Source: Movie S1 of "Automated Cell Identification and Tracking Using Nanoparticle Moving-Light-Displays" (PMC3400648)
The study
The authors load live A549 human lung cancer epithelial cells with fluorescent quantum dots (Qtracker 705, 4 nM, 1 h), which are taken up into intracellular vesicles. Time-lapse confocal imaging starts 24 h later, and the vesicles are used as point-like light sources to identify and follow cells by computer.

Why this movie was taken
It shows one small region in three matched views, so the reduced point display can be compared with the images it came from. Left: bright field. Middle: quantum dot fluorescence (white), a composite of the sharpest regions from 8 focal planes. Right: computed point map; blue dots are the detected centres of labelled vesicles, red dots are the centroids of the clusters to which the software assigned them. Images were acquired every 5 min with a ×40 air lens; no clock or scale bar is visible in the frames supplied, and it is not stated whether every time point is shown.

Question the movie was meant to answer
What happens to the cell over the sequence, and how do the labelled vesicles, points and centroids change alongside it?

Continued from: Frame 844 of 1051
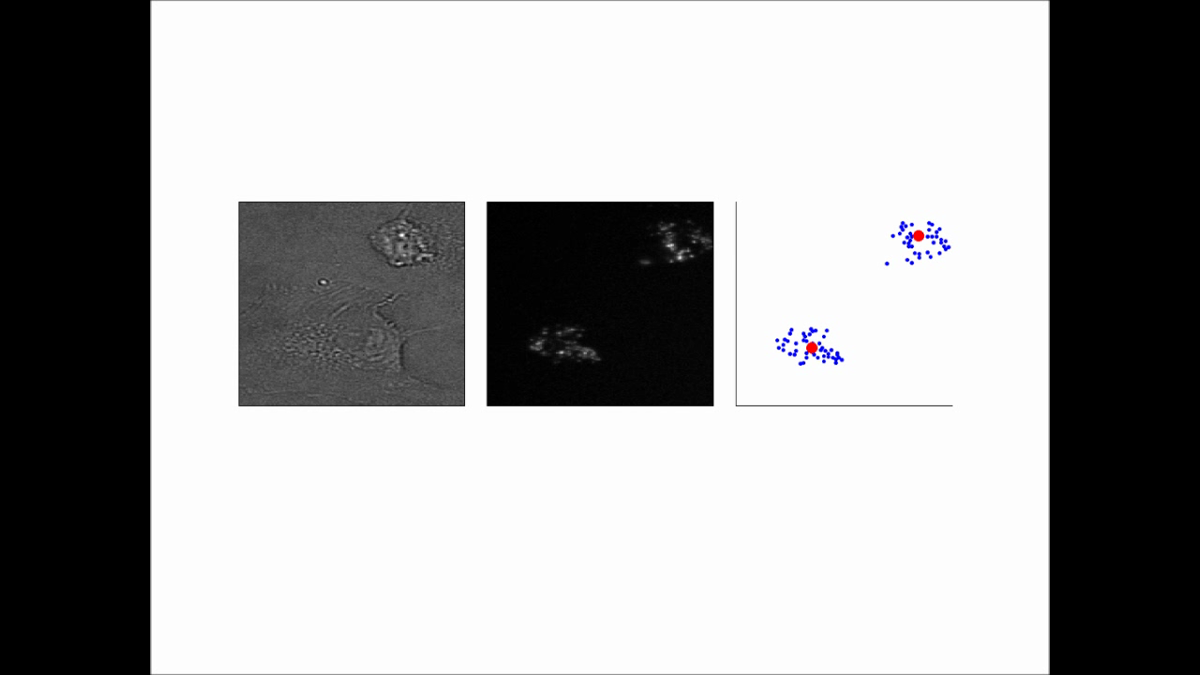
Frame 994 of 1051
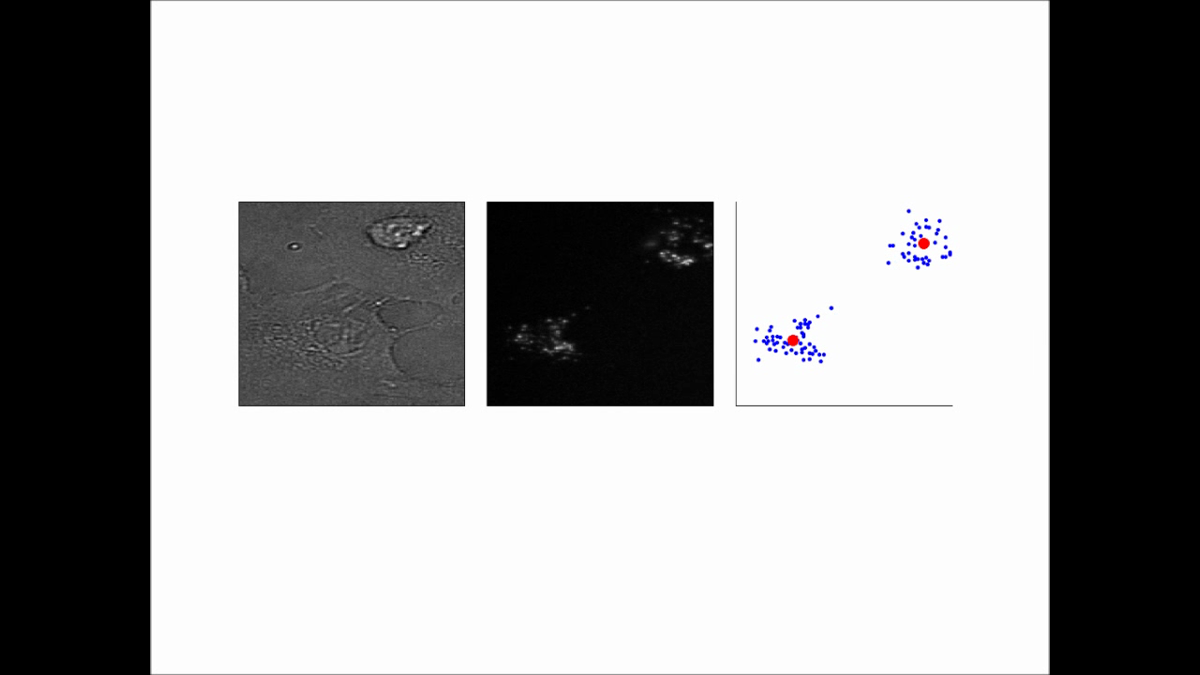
The lower daughter has moved its nucleus and organelles further toward the open substrate while its rear remains anchored. Its oval nucleus, previously against the rear margin, now sits about 5 µm further forward, with most vesicles still ahead. The centroid shifts the same way by about 3 µm. The rear arc has advanced only 1–2 µm in these 25 min, and its anchor strand persists, so forces inside the cell probably pull the nucleus faster than rear adhesions release. The margins by the old bridge now enclose a lens of bare substrate. The arcs toward the sister kept changing pattern and faded, favouring membrane folds over stable contractile bundles.

A few lower-daughter vesicles now trail toward the sister, following a lone point detected nearer the notch; this may be transport along microtubules. A small bright spot remains at the notch, leaving abscission unproven.

The refractile body of the upper daughter has become smoother and flatter and has shifted about 3 µm away from the sister, while the brightest vesicles beneath its border stayed behind. The daughter's thick centre could be sliding past its vesicles, or a separate cell or debris could be moving over it; neither is settled. The upper centroid shifts only slightly, with vesicles more dispersed around it.

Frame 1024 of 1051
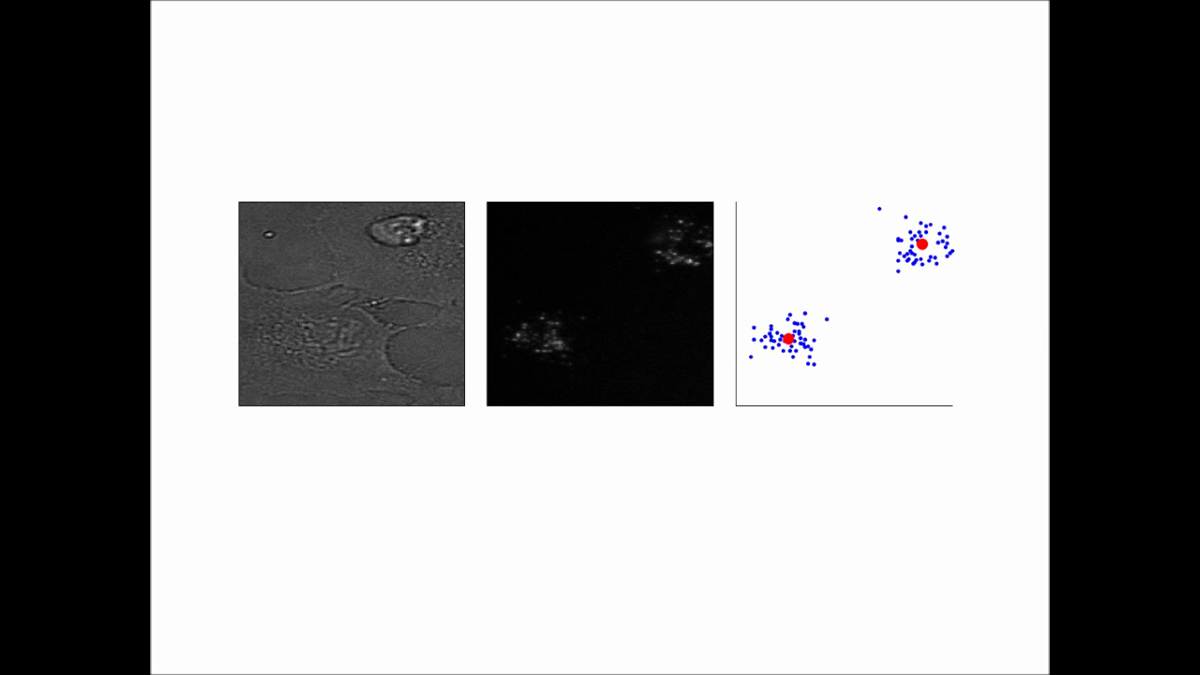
The lower daughter keeps edging toward the open substrate, with its organelles still ahead of its nucleus. The nuclear oval and the centroid both shift slightly that way, while the rear anchor stays in place. The rear arc advances only a little. The lower daughter's margin beside the old bridge has become a straighter diagonal, so tension probably still runs between fixed adhesions. On the open side, a long, smooth inward arc now stands out, ending at a small cusp; it fits a taut edge strung between attachments, although it could partly be a neighbour's margin and sharper focus may reveal it. The notch spot persists, so abscission remains unproven.

Most of the row of vesicles trailing toward the sister is gone, leaving an isolated point, so that excursion looks short-lived. The lower daughter's brightest streak has broken into dimmer, separate spots, suggesting dispersal, with focus or fading possible. In the upper daughter, the brightest group has loosened around the still-refractile oval, while its centroid barely moves.

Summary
A549 cells sort endocytosed quantum dots into vesicles that probably travel on microtubules and crowd around the nucleus, so label reports organelle position rather than cell outline. The movie holds 35 time points, each shown for about 30 frames and 5 min apart by the clocks of the companion movies, so it spans about 170 min.

The cell was probably already rounding for mitosis, with a vesicle ring around a probable nucleus or spindle region (frame 1), and rounded further over 10 min (64). In the next 5 min a furrow divided it, probably through actomyosin contraction, and vesicles went about equally to both halves (94). The daughters remained joined by a thin bridge while re-spreading (124–214), with their main vesicle groups away from it. They thinned and repeatedly remodelled their edges, presumably through actin-driven protrusion, adhesion and contraction (274–604).

From 664 the lower daughter's vesicles followed its lamella toward open substrate, ahead of its nucleus; the nucleus later shifted forward too (994), while the rear stayed anchored. The upper daughter's vesicles drifted the other way, and its centre turned refractile (844–1024). Abscission was never demonstrated.

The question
The cell divides, and its label is shared between two daughters that spread and move their organelle-rich regions apart. The movie answers the question clearly for division and partly for later behaviour. One centroid (frames 1, 64) becomes two, about 9 µm apart, during furrowing (94), before the daughters visibly separate. They reach about 32 µm within the next 55 min (424) and then hold at 30–33 µm, so later movement turns their axis rather than lengthening it. Point counts dip and recover, so merging or focus probably explains much of the variation, not lost cargo. Centroids follow large shifts (664–1024) but miss lamella growth (394–574), and a change in which vesicles are resolved can move one by a micrometre or more (604). The points alone cannot establish chromosome segregation or abscission, and this is one cell.

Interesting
First, a bar or spot marked the sisters' junction intermittently from frame 154 to 1024, about 145 min; one study in HeLa cells gives about 65 min to abscission, and bridge tension delays it [PMC9730121]. It could be a lasting midbody bridge, a remnant after abscission, or folded membrane; I have low confidence in choosing. Imaging tubulin and MKLP1, and photobleaching a cytosolic fluorescent protein in one sister, would test continuity.

Second, the lower daughter's vesicles changed from mainly away from the bridge (154) to the lamella side of its nucleus (664–1024), while its sister's did not adopt that layout. This could mean centrosome reorientation with migration. The vesicle shift is clear; the cause is only plausible. Centrin and DNA labels, with brief dynein inhibition or microtubule depolymerization, would test it.

Third, a refractile body appeared on the outline of the upper daughter's raised centre as focus shifted, then flattened while label persisted around it (844–1024). In the wide-field companion movie it stays with that daughter's vesicles for at least 100 min and lengthens, so loose debris is unlikely; the daughter's own thick centre or an attached overlying cell remain, with low to moderate confidence in the first. Three-dimensional imaging with membrane, DNA and viability dyes would distinguish these.

